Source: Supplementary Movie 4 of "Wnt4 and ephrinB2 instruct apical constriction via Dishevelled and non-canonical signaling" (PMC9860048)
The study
The authors use Xenopus laevis embryos to ask which signalling proteins act in neural plate cells during neural tube closure. They lower individual proteins with morpholinos (MOs), add back normal or altered versions as RNA, and look at cell shape and actin.

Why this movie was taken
It follows actin in living neural plate cells when the receptor Ror2 is reduced. MOs and RNAs were injected with GFP-UtrCH (labelled GFP-Utroph; green), which binds F-actin, into the D1.1 blastomere at the 16-cell stage. A drawing at top left shows the injection and the imaged area. Five conditions: Control MO; Ror2 MO; Ror2 MO plus Ror2-WT (normal Ror2); plus Ror2-ΔFz (no Frizzled-like domain, the extracellular part known to bind Wnts); plus Ror2-ΔPR (no proline-rich domain in the intracellular tail). Each has a wide view on the right and, on the left, a magnified view of the red dashed box. Confocal, single plane near the apical side, stage 14-15, one image per 15 s, for under 10 min; no clock is printed. Scale bars 50 µm.

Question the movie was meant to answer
How does F-actin look and behave over time in neural plate cells in each of the five conditions?

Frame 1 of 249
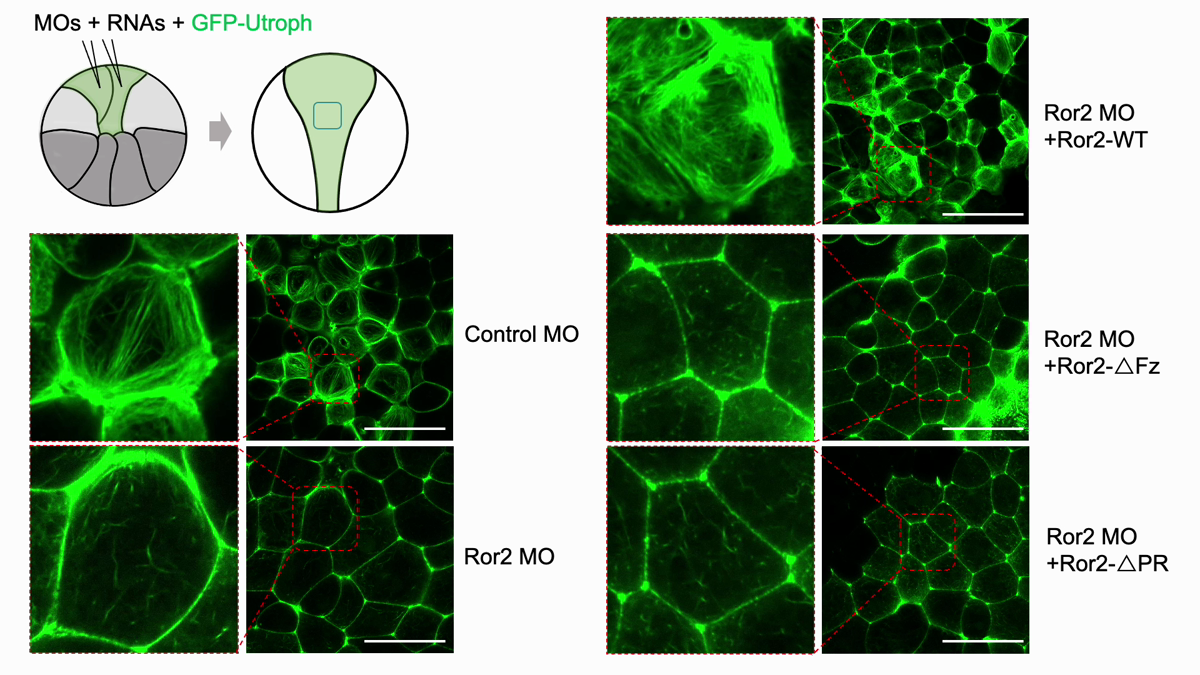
Neural plate cells close the neural tube partly by apical constriction: myosin II pulls on F-actin in a belt along the cell junctions and in a medial network under the apical membrane, and adhesion at junctions and vertices passes that tension to neighbours, so shrinking apices help bend the sheet. Ror2 is a receptor known from other work to carry non-canonical Wnt signals to the cytoskeleton. The experiment asks whether these cells need Ror2 to organise apical actin, and whether a receptor lacking its Frizzled-like domain or its intracellular proline-rich domain can substitute.

The conditions already differ. Control cells carry long, thick F-actin bundles across the apex, anchored in heavy junctional cables, and many apices are small and rounded, as expected where constricted and expanded apices alternate in the normal plate (PMC10733383). Ror2-depleted cells are mostly broader, with thin junctional actin concentrated at vertices and only thin, sparse medial filaments; a few in the magnified cell wind for nearly 10 µm, so these cells can make long filaments but have probably failed to build a contractile network. Normal Ror2 restores dense bundles and meshwork, though unevenly between cells, perhaps because the RNA is inherited unequally. ΔFz and ΔPR cells resemble depleted ones, with thin, beaded junctions and sparse filaments, suggesting both domains matter. GFP-UtrCH dose may differ between embryos, so arrangement is safer to compare than brightness, and one still image cannot show contraction or turnover.

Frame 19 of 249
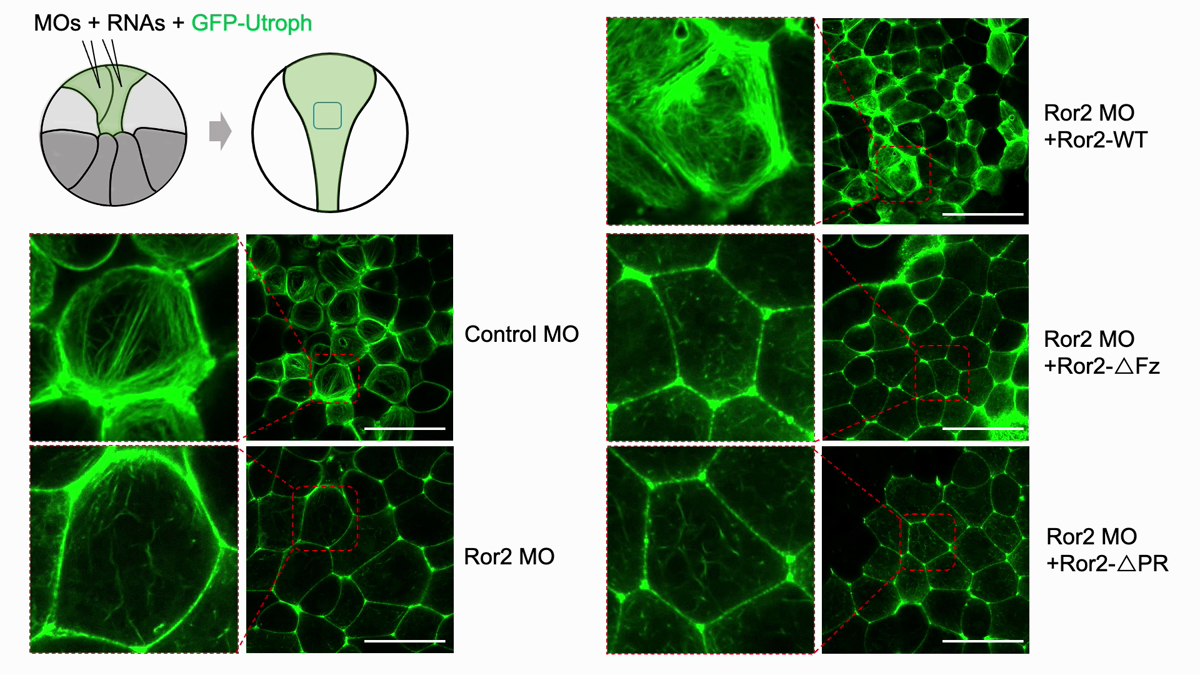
The thick apical bundles and the longest winding filaments both persist, while the smaller filaments and dots of the depleted and mutant-receptor cells are exchanged from image to image. This interval covers three 15 s steps. In the magnified control cell, the same long bundles still cross the apex between the same junctional cables, so they are probably crosslinked and held under tension at both ends. The Ror2-WT cell likewise keeps its junctional bundles and the dense actin patches beside them, while its finer medial meshwork shifts.

In the Ror2-depleted cell, the same winding filaments stay recognisable mid-apex, and the ΔPR cell keeps a branched thread, while small pieces around them come and go. What these cells lack is therefore not every stable filament but a dense array joined to the junctions. The ΔFz cell shows the fastest exchange of dots and short pieces. Its vertices also travel together by about 2 µm without changing the apical area, and stippled, heavily labelled cells at one edge of its patch leave the plane, so the embryo is probably moving or tilting. Filaments slipping out of the plane could mimic turnover. No magnified apex clearly shrinks yet.

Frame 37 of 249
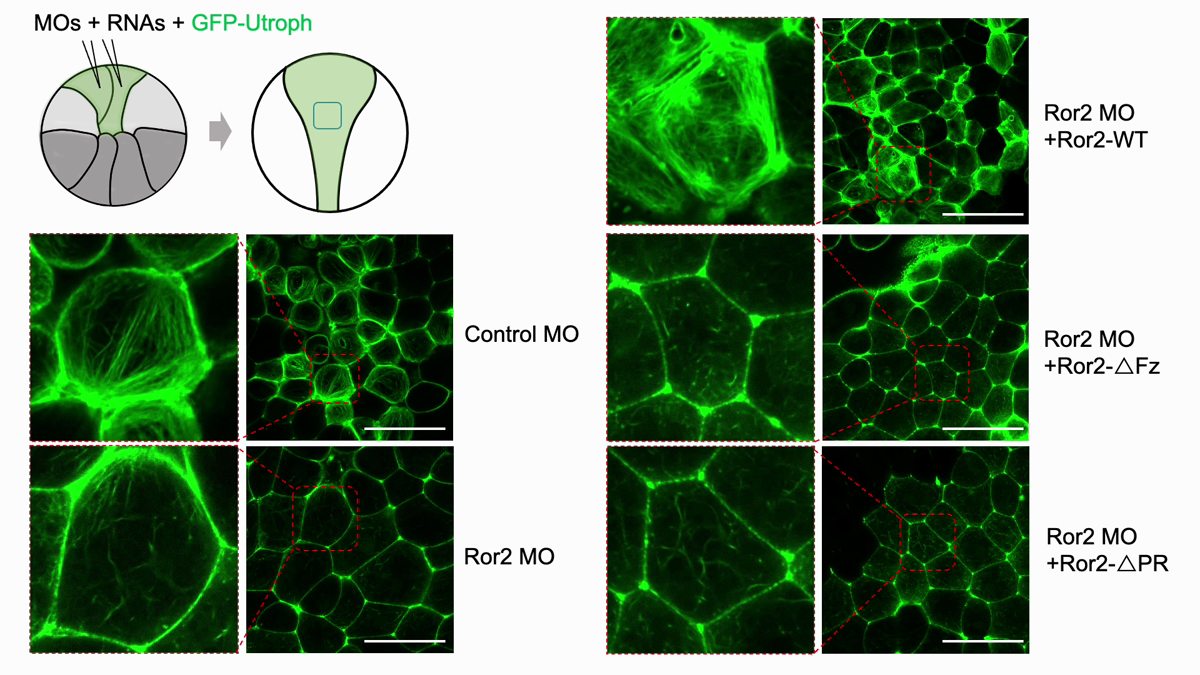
The actin-rich apices rearrange their medial network while keeping its anchors, whereas the depleted and mutant-receptor cells rearrange a sparse set of separate filaments. In the control cell, the bundles still span the apex, but their spacing and the finer strands between them have changed. In the Ror2-WT cell, the dense patches beside the thick junctional cables persist, though one begins to loosen as the mesh shifts. Changing myosin pull could produce both rearrangements, as could assembly and disassembly; neither apex shows clear net constriction.

The ΔFz cell moves with its neighbours by another 2 µm or so, its vertices travelling together, so this is probably tissue movement or embryo drift rather than shape change. A filament lying along one of its junctions, there since the first image, is still in place, and a curved one forms near a vertex, so not all filaments here are fleeting. The Ror2-depleted cell keeps its winding mid-apical filaments and bends them only slightly, and the ΔPR cell keeps its branched threads. None consolidates into a spanning bundle, supporting a defect in network organisation rather than a complete loss of assembly.

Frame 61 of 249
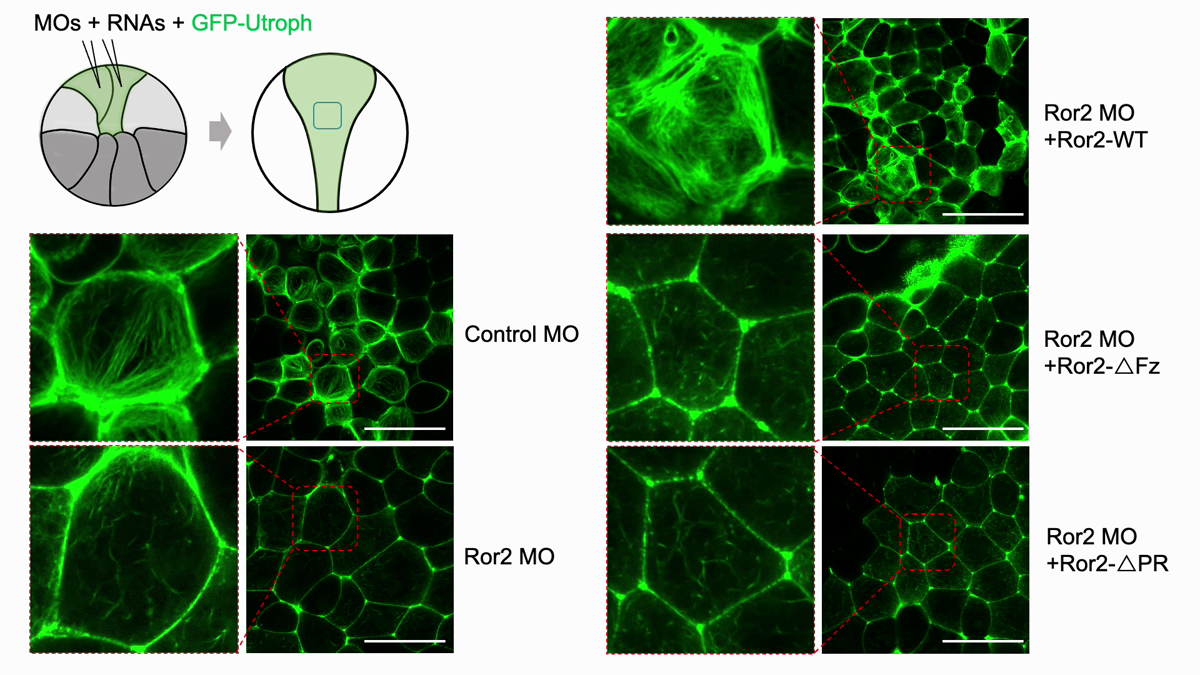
The control apex loosens and redistributes its spanning bundles without losing their anchorage. Over one minute, a few thick converging bundles separate into a more even fan of finer strands between the same junctional cables, so the bundles persist as an array while individual ones probably split, slide or exchange filaments. In the Ror2-WT cell, the dense patch along one junction loosens and thins by about 13%, the medial mesh becomes more even, and the cable on the opposite side resolves into separate strands. Filaments could be released from the patches or pulled out of them, but neither apex clearly shrinks.

The ΔFz cell keeps moving with its vertices nearly together, again favouring tissue drift over shape change. The filament along its junction is still visible after 2.5 min, so some filaments last for minutes there without being built into a network. At the edge of this labelled patch, a cell first seen as a ring fills with stippled actin, probably because its microvillus-like apical surface moved into the plane; this is not evidence of constriction. The Ror2-depleted cell keeps its winding filaments and the ΔPR cell its branched threads, while only the smaller pieces around them turn over.

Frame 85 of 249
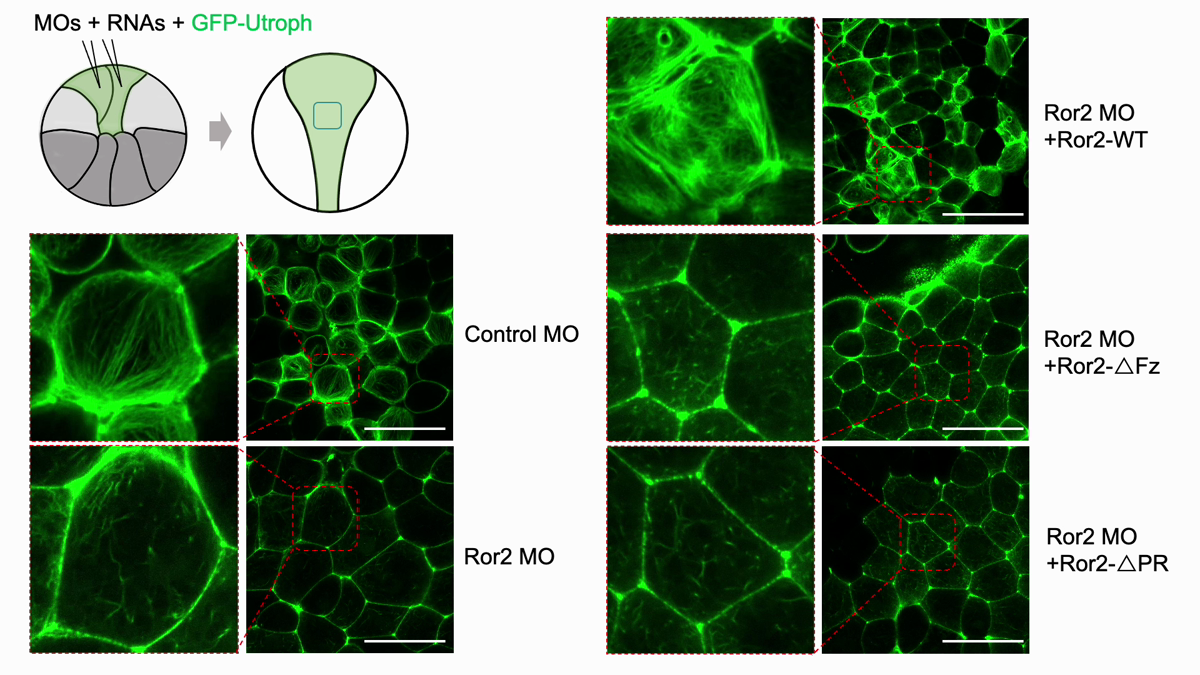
The Ror2-WT cell redistributes actin within its medial network while its anchoring cables persist. A focus in the mesh near one junction grows modestly denser, the cable on the opposite side remains split into strands, and the patch beside a third junction keeps thinning. Myosin could be gathering filaments locally, or new actin could be assembling there; the surrounding junctions do not move inward together, so this is not yet constriction. The control apex likewise keeps its fan of bundles, with only their spacing and crossings altered, while the fine criss-crossing filaments on the other half of its apex become sparser.

The Ror2-depleted cell still holds the long, winding filament seen mid-apex since the start, now with small forks at one end. It is not visibly tied to junctions at both ends, so it probably bears little tension, unlike the straight control bundles, yet it has lasted 3.5 min. The ΔPR cell also keeps its branched threads, while short filaments in the ΔFz cell rearrange without joining up.

The ΔFz vertices keep travelling together, again suggesting tissue drift. At the patch edge, the isolated patch of stippled actin now shrinks, which supports the earlier reading that this cell's surface is passing through the imaging plane.

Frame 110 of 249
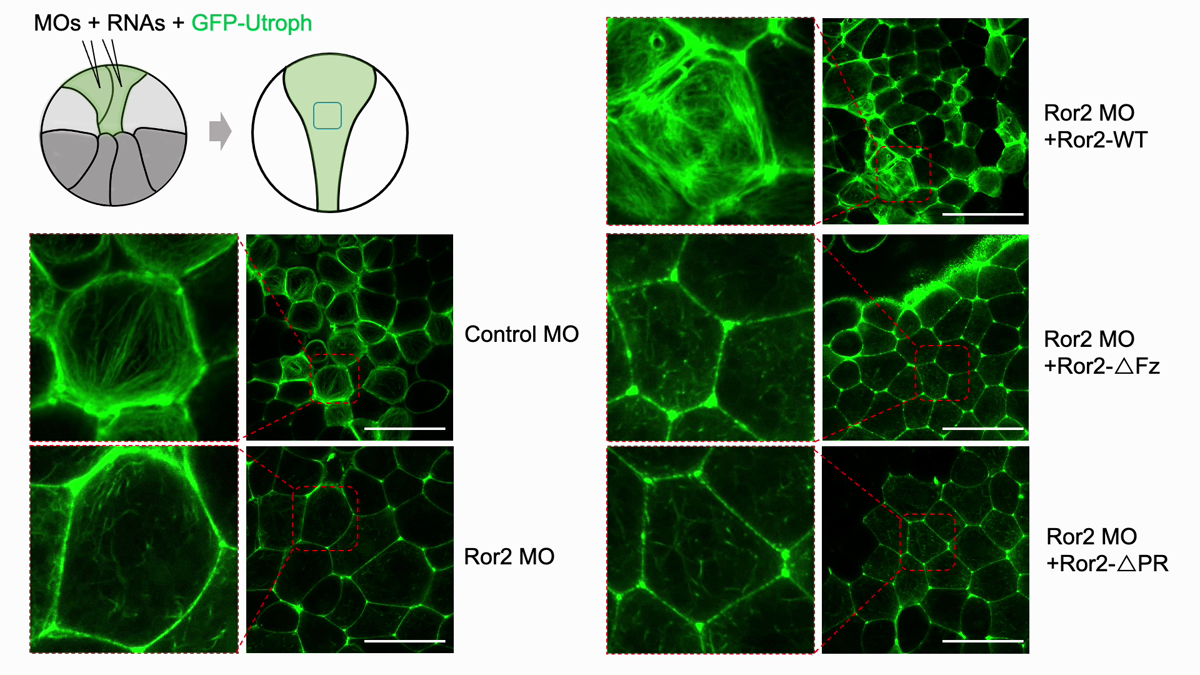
The Ror2-WT cell holds a dense focus in its medial network near one junction for most of this interval, and the focus only starts to fade at the end. The mesh around it keeps becoming more even. A sustained local pull could explain this, as could continued assembly there; the apex shows no clear shrinkage, so the gathering is not converted into visible constriction. The control cell regroups part of its even fan into fewer, more distinct central bundles, still reaching the junctional cables, so bundling and splitting both seem possible within one anchored array.

The control cell's broadest junctional cable thins, losing about 20% of its signal while the surrounding field loses about 10%. The shared part is probably a change of focus or bleaching, but the extra loss suggests that the cable is also unpacking or leaving the plane locally.

The Ror2-depleted cell keeps its long winding filament, which bends and changes its forks, and the ΔPR cell keeps branched threads; only the smaller pieces are exchanged. The ΔFz vertices keep drifting together. At the patch edge the isolated stippling nearly vanishes while a neighbouring stippled rim broadens, so the tissue is probably also shifting in depth.

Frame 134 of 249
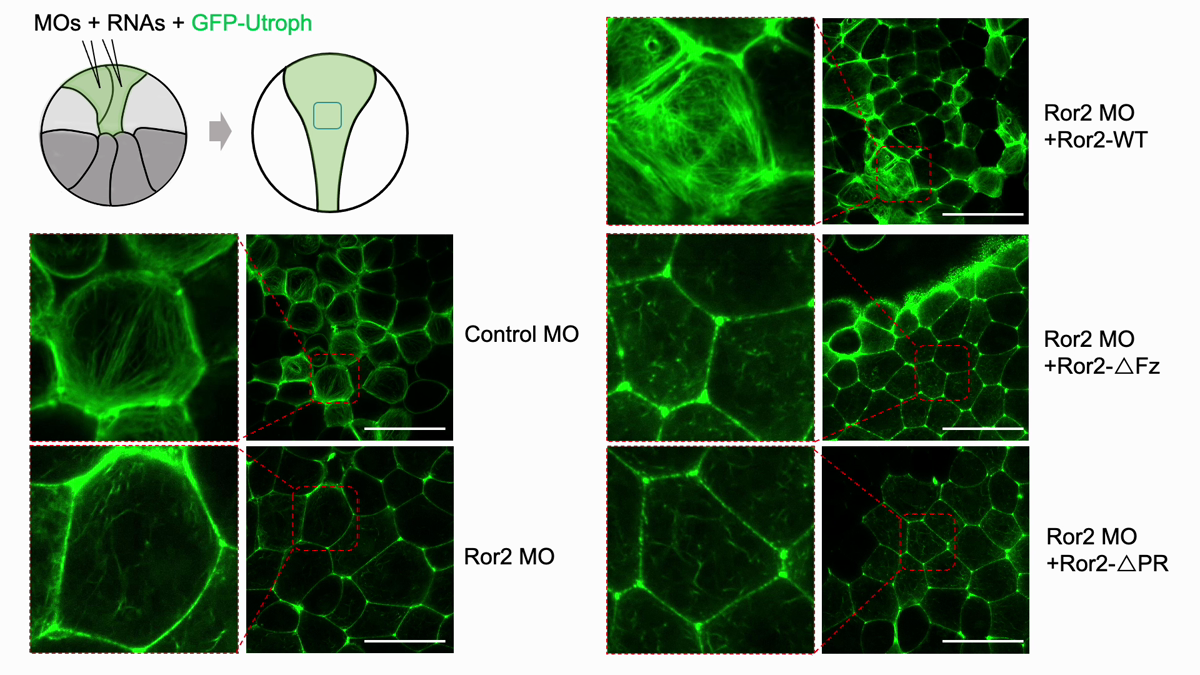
The Ror2-WT cell disperses its medial focus, which loses about a quarter of its signal over one minute while the mesh settles into a more even, rounded network. The strands of the far junctional cable splay further apart, so this cable is probably a loose bundle whose filaments separate and rejoin as local pull or crosslinking changes. The apex again does not clearly shrink.

In the control cell, the fan thins on one side and the central bundles look shorter and finer, but the array remains attached. Its broadest junctional cable keeps narrowing, losing more signal than the field around it. The whole field is also dimming, faster now than in the first minutes, so part of the thinning is probably the apical network leaving the plane.

The Ror2-depleted cell still carries the winding mid-apical filament, with forks and loops that change at its ends. A filament that lasts this long is not simply being assembled and lost; it is curved and not visibly anchored at both ends, so it is probably slack. The ΔPR cell likewise keeps thin branched filaments mid-apex, and the ΔFz cell reshuffles fragments as its vertices drift together. No magnified apex clearly constricts.

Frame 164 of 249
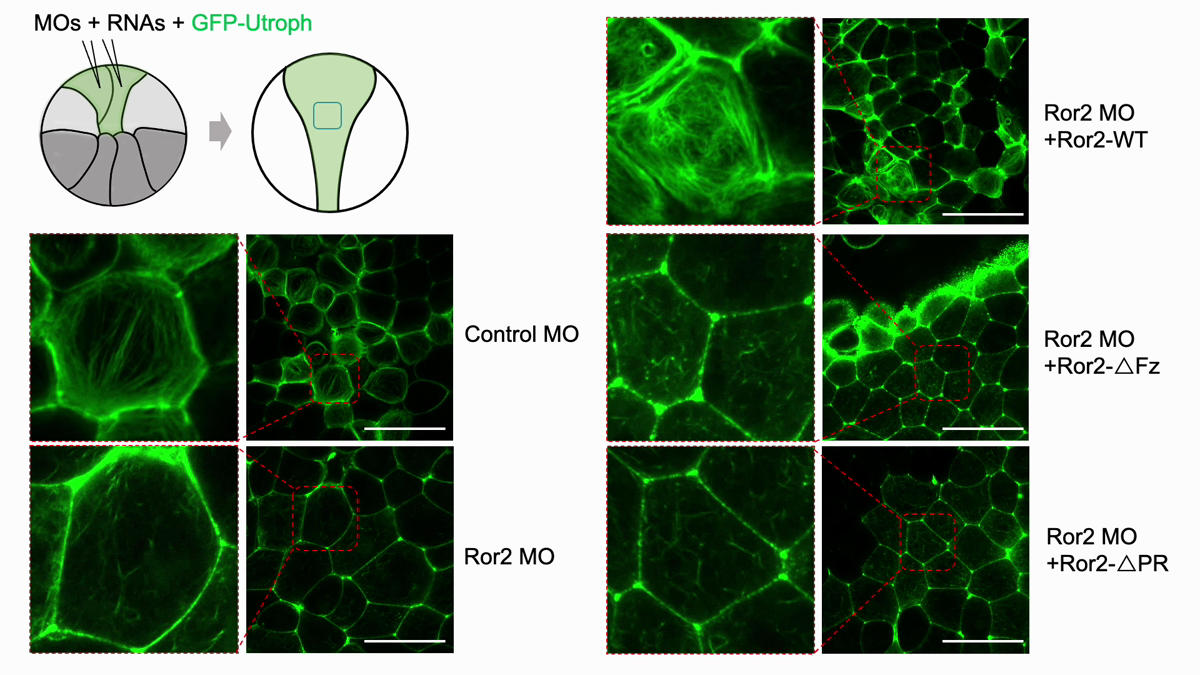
The control cell rebuilds part of its spanning array: the central bundles that had looked short and fine now run longer and straighter across the apex, and strands fill in again on the side that had thinned. The earlier thinning was therefore temporary, caused by filament exchange or by bundles dipping out of the plane. Its once-broad junctional cable instead keeps losing signal, about 25% against 7% for the field, so the medial array stays anchored to a much thinner border.

In the Ror2-WT cell, the medial mesh stays rounded and even without becoming denser, and the neighbouring cable opens into parallel strands with gaps between them. The links between the mesh and its junctions may be loosening. There is no sign of constriction.

The Ror2-depleted cell's winding filament persists in a simpler, forked form. The ΔFz cell gains more short filaments and dots, and in the neighbouring apex, now carried into view by the drift, a short bright filament forms mid-apex without reaching a junction. Cells at the edge of the ΔFz patch fill with stippled actin, which narrows their dark interiors, probably because their apical surfaces are entering the plane. ΔPR cells keep sparse, branched filaments.

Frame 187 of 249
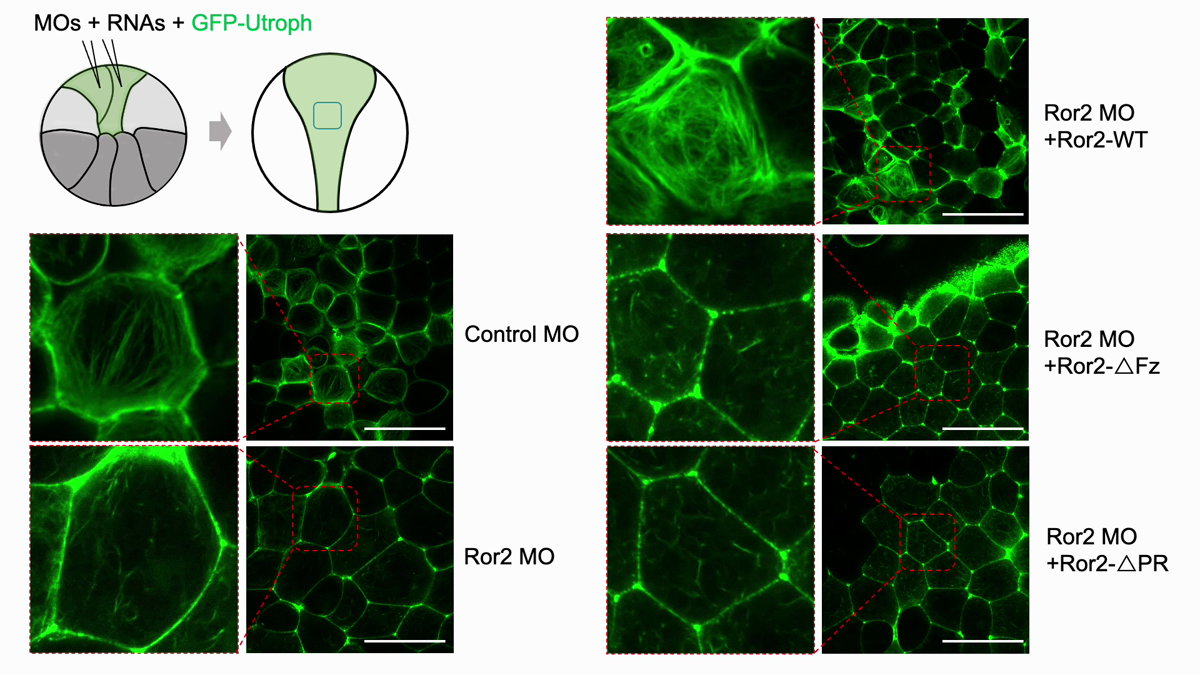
The mutant-receptor cells show that local filament bundling can happen without a network. In the magnified ΔFz view, the short filament that had formed in the middle of one apex becomes a brighter rod and lasts across several images but reaches no junction, while fainter pieces around it thin out. The ΔPR cell also shows a distinct bright filament near one vertex besides its curved ones. Filaments can probably elongate or bundle locally, but do not become linked to one another and anchored at junctions. A small focus shift could sharpen them too.

Elsewhere in the ΔPR field, one multicellular vertex at the side of the patch grows much brighter and broader while the rest of the field slowly dims. Actin may be accumulating there, or a heavily labelled neighbour may be rising into the plane.

The control cell's central bundles stay anchored and become more distinct as the finer strands around them thin. In the Ror2-WT cell, the mesh loosens into separable curved filaments with gaps, without constriction. The Ror2-depleted cell keeps its forked, winding filament and exchanges only short pieces around it.

At the ΔFz patch edge, stippled actin spreads further over cells and a ring-shaped outline enters beyond them, supporting a continuing shift of the tissue through the plane.

